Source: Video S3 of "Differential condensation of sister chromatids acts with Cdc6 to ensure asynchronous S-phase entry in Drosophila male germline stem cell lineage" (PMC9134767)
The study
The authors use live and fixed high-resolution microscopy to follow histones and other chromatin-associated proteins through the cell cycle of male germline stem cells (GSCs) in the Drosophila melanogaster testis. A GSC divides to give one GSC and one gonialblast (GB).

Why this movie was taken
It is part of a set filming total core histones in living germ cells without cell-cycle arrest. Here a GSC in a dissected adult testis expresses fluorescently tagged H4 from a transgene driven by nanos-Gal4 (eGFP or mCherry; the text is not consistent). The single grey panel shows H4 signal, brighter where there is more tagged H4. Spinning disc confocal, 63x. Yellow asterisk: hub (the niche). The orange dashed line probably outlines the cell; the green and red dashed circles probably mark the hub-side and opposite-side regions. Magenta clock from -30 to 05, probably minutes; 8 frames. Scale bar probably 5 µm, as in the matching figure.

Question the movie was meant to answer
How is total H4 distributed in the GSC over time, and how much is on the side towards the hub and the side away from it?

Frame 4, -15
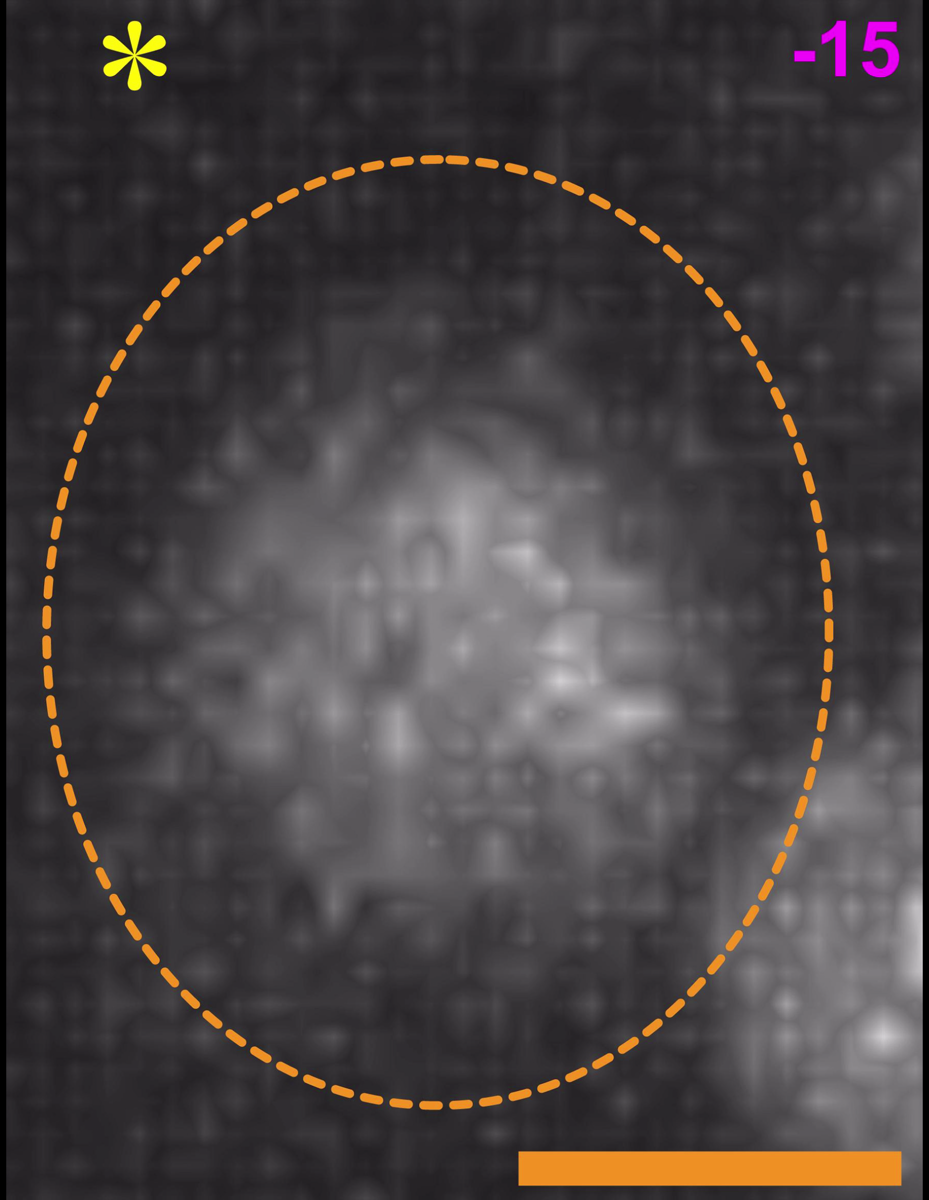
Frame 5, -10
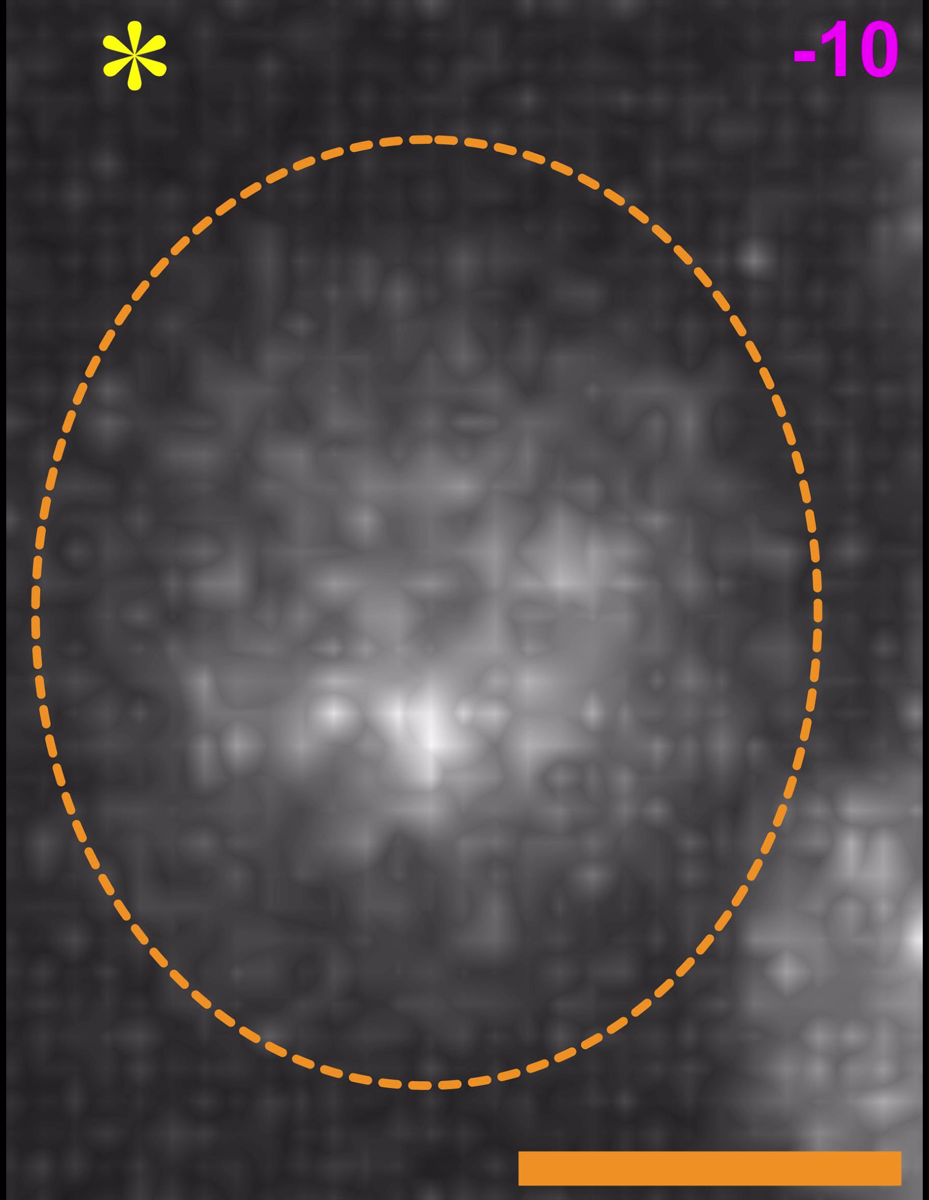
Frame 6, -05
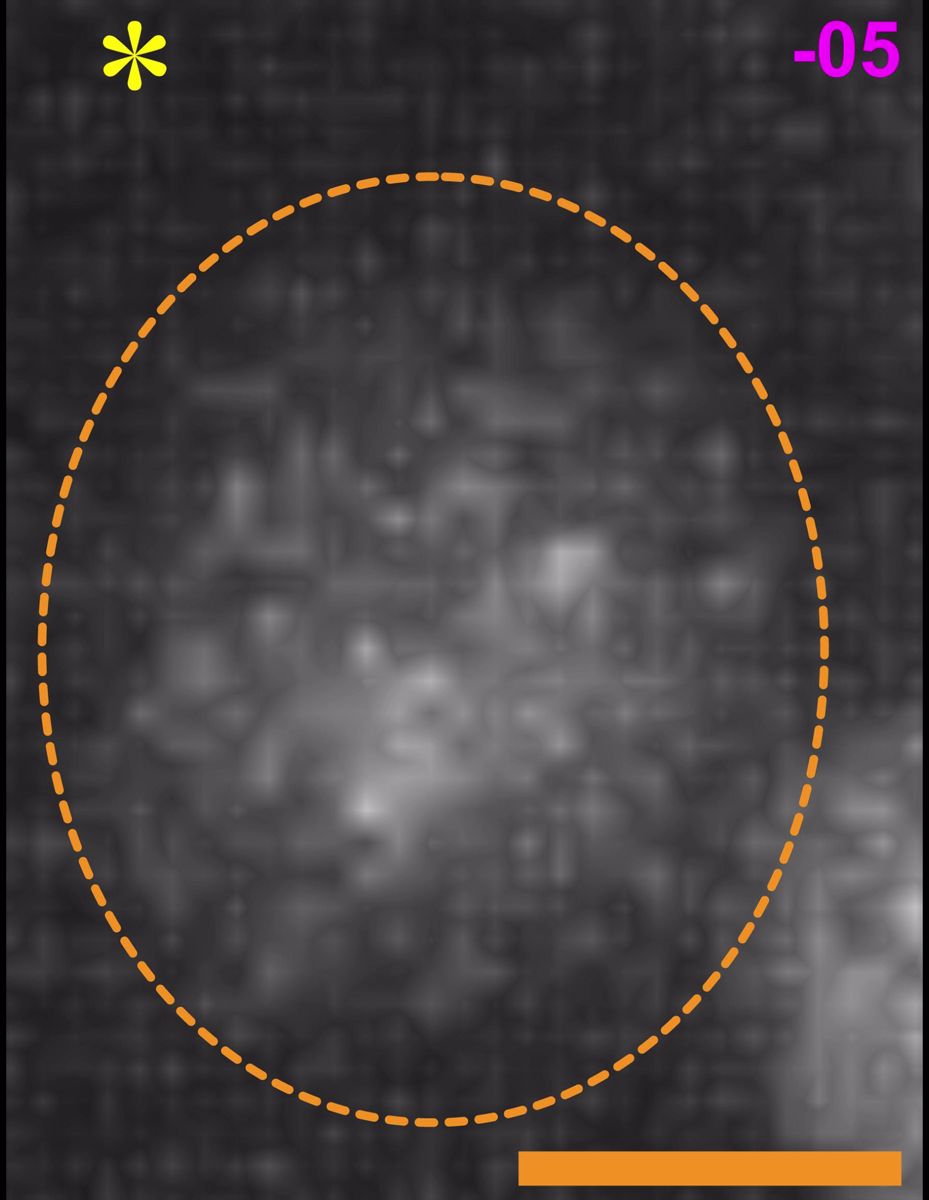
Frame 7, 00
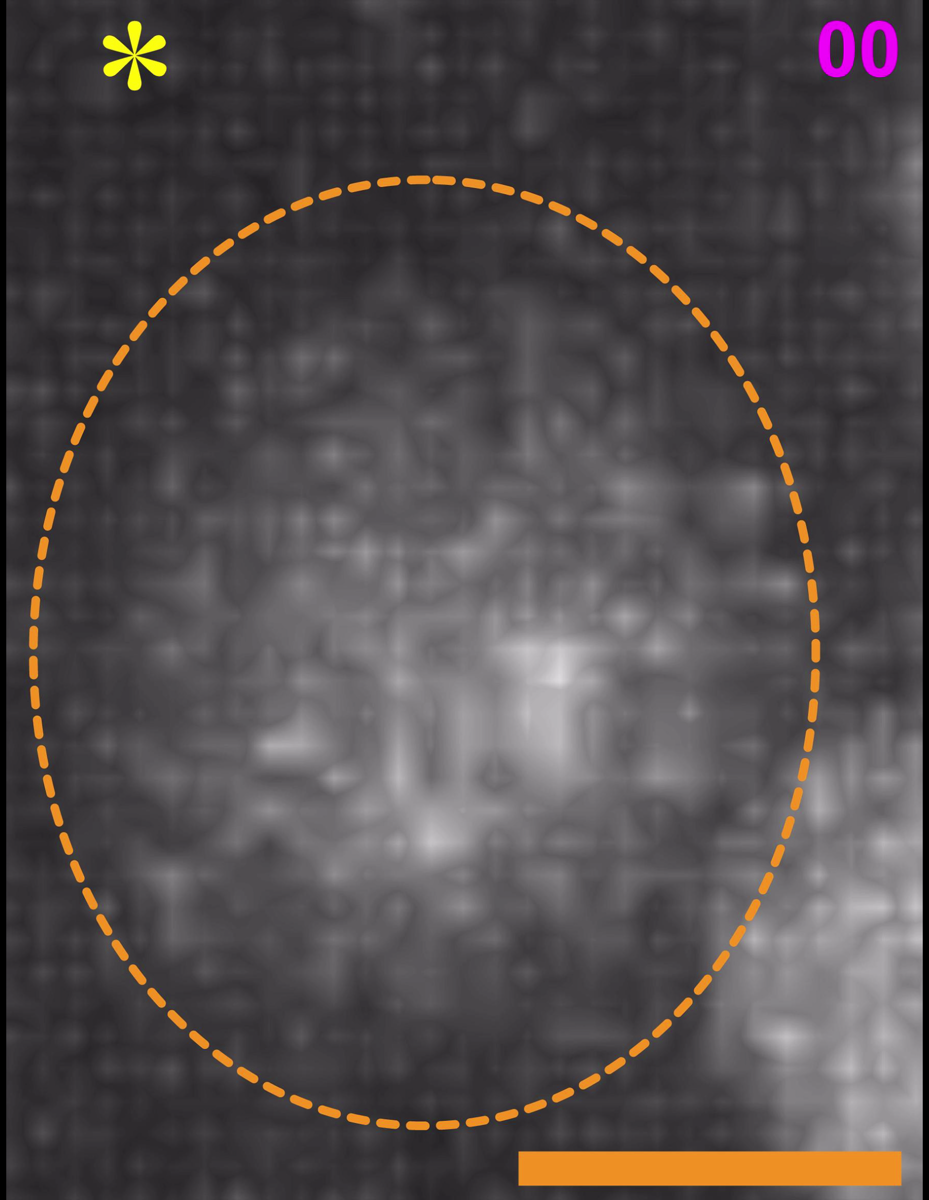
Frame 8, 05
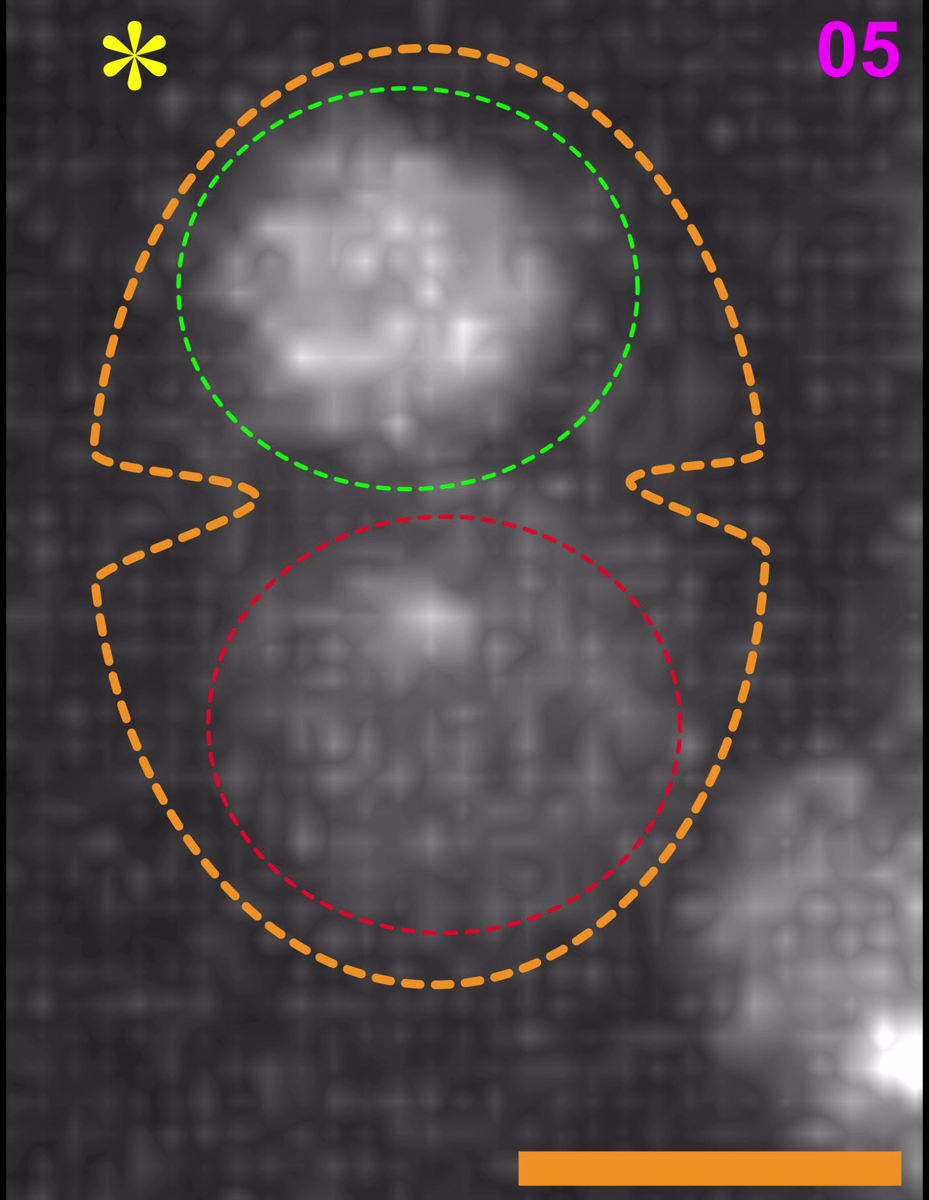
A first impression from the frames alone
The two sister sides may be leaving mitosis at different times. At 05 the hub side has a compact, rounded, bright H4 mass with nearly clear cytoplasm around it. The far side still shows the dim, spread H4 seen from -10 to 00, plus one small clump. Read literally, the prospective GSC has re-formed a nucleus while the prospective gonialblast still looks prometaphase- or anaphase-like, although both share one cell and one mitotic clock. The authors' group reports different condensation and asynchronous S-phase entry for the two sisters; a lag already present at mitotic exit would be an earlier step (inference). A tilted division with the far set out of focus is a strong alternative.

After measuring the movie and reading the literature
One dividing stem cell's daughters look unequal
In the last frame of one fly-testis movie the daughter nucleus beside the niche is compact and bright while its sister is a dim, wider haze; none of three other stem-cell films shows this, so an off-focus or tilted view added to the already published histone difference is the likelier reason, although focus itself could not be tested.

A male germline stem cell divides with one set of chromatids staying beside the niche and one moving away. In the last frame of this H4 movie the two look strikingly unlike: the niche-side mass is round and bright; the far side is a dim haze with a small clump near the furrow. Core signal is 129 against 67, core-to-surround 5.7 against 2.1, half-radius 2.1 against 2.7 um. The observation is confirmed, for one frame of one cell.

What cannot be tested comes first. There is no z-stack and no DNA, envelope or import marker, so neither focus nor mitotic exit is measured. My blur simulation did not discriminate, and the far side's relative texture (0.094 against 0.064) and sharp clump speak against simple defocus.

Still, the reading that the far side leaves mitosis late is not supported. The diffuse far side is in 1 of 4 stem-cell telophases; S1, S5 and S6 have compact sisters, as do both SG pairs. In S6, new H3 is diffuse on both sides at 05 and nuclear on both at 10, so any lag there is under one frame. A single view can mislead: in the nominally symmetric S2 pair the cores differ 71 against 95 and core/ring 3.7 against 12.6. Nor is the far haze clearly leftover mitotic haze: down-left it falls to 11 at 3 um where frame 7 reads 38, although the right sector falls less.

The sisters lie 5.6 um apart in the image, against about 8 um in S1 and S5. A tilted axis would do this; so would an earlier stage, since S6 measures 5.4 um at 05, or a smaller cell. Against me, the far mass is also slightly broader in S1 and S5, by one 0.3-um bin, and in the authors' Fig S1B both sides peak in the same slices.

The paper reports and plots the brightness part: 1.42-fold more H4 toward the stem cell, from z-stack sums; the circles in this frame give about 1.5 (arithmetic). Its H4 still, Fig 1D, has two compact masses. The passages read do not discuss unequal mitotic exit, and the paper finds the gonialblast replicating first. In fly neuroblasts, unequal nuclear resealing and growth at mitotic exit is known.

My judgement (inference): off-focus or tilted far nucleus plus the published asymmetry, about 55%; the asymmetry or looser chromatin alone 22%; a true lag 15%; a wrong outline or abnormal division 8%. Full-depth stacks with DNA, lamin and import markers would settle it.

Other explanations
(1) Real lag in far-side nuclear re-formation or histone re-import (about 15%). For: short separation, possibly early telophase; the far side is less compact than the hub side in all 3 total-histone GSC movies measured, though only slightly in S1 and S5; in S6 new-H3 core/ring is 1.1 far v 1.4 hub at 05 and 2.5 v 3.2 at 10. Against: no diffuse far side in 0 of 3 other GSCs; core/ring contrasts as large occur in SG pair S2; lower bound histone alone would give the S6 ratios; 5-min sampling; no marker. (2) Published histone asymmetry or looser far-side chromatin with no focus effect (about 22%): gives the brightness ratio (about 1.5 here, mean 1.42 in the paper) and a slightly broader far mass, but not by itself the lack of a compact mass. (3) A neighbour's nucleus at the hub side, a mis-drawn outline or an abnormal division (about 8%): appearance jumps in one 5-min step with no visible plate or anaphase; cannot be excluded without a membrane label.

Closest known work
Nearest on the brightness: PMC9134767 (source, opened): H3/H4/H2A higher on GSC side in telophase; asynchronous S phase with GB first; no exit timing in the passages read. Nearest on the idea: PMC8491657 (opened, passages): Drosophila neuroblasts, asymmetric nuclear envelope resealing and differential nuclear growth at mitotic exit; diffusion barrier returns in both daughters in late telophase. Same: sister nuclei unequal from mitotic exit. Differs: cell type, very unequal daughter size, envelope and import markers used. PMC9640340 (opened, passages): protocol, voxel sums in telophase. PMC10174566 (opened, passages): old H3 GSC/GB 1.91, new H3 1.27. PMC12993947 (opened): Chen's letter in the dispute over histone asymmetry. PMC12595462 (Li et al. 2025): tried, not in the collection. PMC11586520 (search opening only): female GSCs keep an intact but permeable envelope in mitosis. Left as new: nothing shown; only the untested idea of a lag under 5 min in male GSCs.

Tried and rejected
Automatic outline filling to split the cell into halves failed (open contours; first part of a check discarded). Automatic circle fitting failed for S2, replaced by hand-set centres refined by centroid. Phase correlation of the neighbour across frames was uninformative, probably because the burnt-in overlay pins the shift near zero. Blur simulation did not discriminate. Fine texture went, if anything, against defocus (0.064 hub, 0.094 far). Core/ring contrast alone was rejected as a marker of mitotic lag because SG pair S2 shows 3.7 v 12.6. Gain or bleaching as the cause of the contrast: rejected, since a uniform change cannot affect two sides of one frame differently.

